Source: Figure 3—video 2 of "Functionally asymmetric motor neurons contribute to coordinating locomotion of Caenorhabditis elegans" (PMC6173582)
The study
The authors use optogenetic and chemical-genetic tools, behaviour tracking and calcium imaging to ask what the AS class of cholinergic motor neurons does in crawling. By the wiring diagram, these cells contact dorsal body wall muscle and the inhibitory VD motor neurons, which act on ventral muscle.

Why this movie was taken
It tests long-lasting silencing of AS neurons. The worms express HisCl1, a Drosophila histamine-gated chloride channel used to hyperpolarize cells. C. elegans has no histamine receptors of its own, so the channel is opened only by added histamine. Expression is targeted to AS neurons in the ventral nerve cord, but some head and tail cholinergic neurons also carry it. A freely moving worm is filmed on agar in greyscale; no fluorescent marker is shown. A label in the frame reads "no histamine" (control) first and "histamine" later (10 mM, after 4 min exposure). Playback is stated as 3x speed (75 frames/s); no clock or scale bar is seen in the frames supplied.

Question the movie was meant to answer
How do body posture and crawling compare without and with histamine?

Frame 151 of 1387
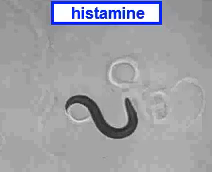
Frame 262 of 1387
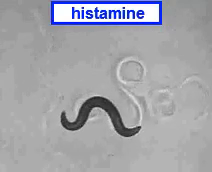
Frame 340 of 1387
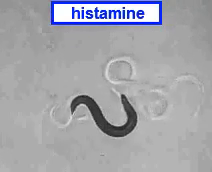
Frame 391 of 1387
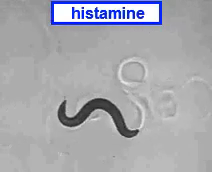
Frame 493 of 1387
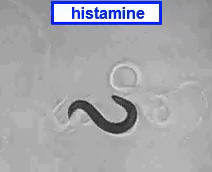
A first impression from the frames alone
During shuttling the treated worm bends deeply to both sides; one-sided collapse appears only in the later forward run. Seen: in the shuttling phase (262-317, 391-476) a pronounced mid-body hump on the less-favoured side sits between opposite hooks at head and tail. At 476 the three bends are comparable. After the forward run from 493 the hump leaves at the tail, and by 541 the body is one coil. Forward cycles after that mostly have shallow counter-bends. Inference: bias may depend on direction of travel, with A-type neurons restoring balance during backward crawling and the B-type circuit depending more on AS input. It could instead depend on time in histamine. The retraced groove could also hold the hump in place, so this is not proven.

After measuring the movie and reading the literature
One bend stays put as the worm shuttles
In one drugged worm, the bend that makes its back-and-forth posture look balanced stays at almost the same place on the agar while the body slides past it in both directions, so the posture does not show that backward crawling corrects one-sided bending, although the start of that bend is not fully explained.

What cannot be tested comes first: this movie has no usable backward run after frame 508, no reversal on clearly unmarked agar, and one worm. Direction of travel, time in histamine and the groove cannot be separated.

The posture is real. While shuttling, the treated worm carries a deep counter-bend between opposite hooks; the bend leaves at the tail near 505, and frames 511-553 are a one-signed coil.

The suggested meaning, that backward crawling restores balance, is not supported. From about 235 to 505 the hump is one bend. In 77 frames with the hump clear of the tail, its mean position on the agar is 1.6 px different between backward and forward travel, while its place on the body shifts by a third to a half of body length. It is not perfectly fixed: the apex spreads up to 19 x 6 px. Its angle is 2.11 rad backward, 1.94 forward and 2.07 at rest. Overall bias in shuttling is also the same both ways, 4.29/2.08 and 4.37/2.26, against 2.62/2.21 without histamine. The worm slides along its own path.

Some measurements favour the other reading. The bend seen at 151 had almost left by 163-169 and was rebuilt at the tail by 235, during slow backing and rest. Its tail lay within 2.5-4 px of the earlier path until 223, then departed, so a groove effect is likely but unproven. A small counter-bend also forms at the tail tip at 451-460. Eight of nine later counter-bends, in mostly forward travel, are weaker than the hump; one, at 589-664, equals it. Against it, the next tail-born bend in both longer backward runs is on the favoured side, 3.2 rad each.

Collapse is not confined to the later run: the worm is strongly one-sided at 154-163, and ring-shaped grooves exist at 151.

Other movies help little. One AS-ablated worm bends deeply both ways going forward, and one partly silenced worm is similarly uneven in both directions.

Figure 3B-III matches this episode and ends about where the coil starts. Its key would make the favoured side dorsal, opposite to the text, but may record only curvature sign. Track retracing on reversal is already described (PMC3391229).

Conclusion: mostly ordinary path-following in one worm. What holds the bend, and what rebuilt it at 169-235, is untested.

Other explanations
A. Backward (A-type) drive restores the counter-bend (about 15% as a main cause). For: the hump was rebuilt at the tail in slow backing or rest; a small counter-bend appears at the tail tip at 451-460 after backing; peak is about 10% higher backward; 8 of 9 later, forward-era counter-bends are weaker. Against: in 2 of 2 longer backward runs the next tail-born bend is on the favoured side and larger (3.2 rad); the hump is as large going forward; the forward-era bend at 589-664 equals it; bias while shuttling is the same both ways.
B. Time in histamine (may contribute, about 15%; not exclusive). For: 8 of 9 later counter-bends weaker. Against: coil-shaped grooves before 151, and net bias falls later (4.85 in 500-830, 2.51 in 830-1387). Filming began 4 min after transfer, for 60 s.
C. Tracking error or head-tail swap (under 3%): brightness order nearly always correct, no midline jump after the cut. Bends at the very tail are clipped, so values before 235 are the least certain.
D. HisCl1 in head or tail neurons causing the shuttling: possible, raised by the authors, not testable here.

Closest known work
Nearest opened: PMC3391229. The head makes the curvature, the body follows its path, and a reversing worm often retraces part of its track before veering off (citing Zhao et al. 2003). Same behaviour; no AS silencing. Left as new: only that one AS-silenced, one-sided worm does it too.
PMC6173582 (source, opened): plots a matching episode and reports the general bias; does not interpret the hump.
PMC5780044 (opened by keyword; abstract): A-type neurons as oscillators for backward crawling; makes rival A plausible, but the passage returned does not address AS silencing or bias by direction.
PMC6062986, PMC3614513 (abstracts only): tyramine/SER-2 and deep ventral turns; different manipulation.

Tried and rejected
My first draft said the hump simply pre-dated the reversals; a check showed it nearly left and was re-formed, so that claim is narrowed. It also said seven later weak counter-bends; the count is eight of nine. Forward v backward at matched later times: no usable backward run. First orientation pass swapped ends through a code error, redone in 14 and 16. fig4-video1 and fig4-video4 have no backward run; in the ablation movie 139 of 300 post-ablation frames, mostly self-contact, were untrackable.

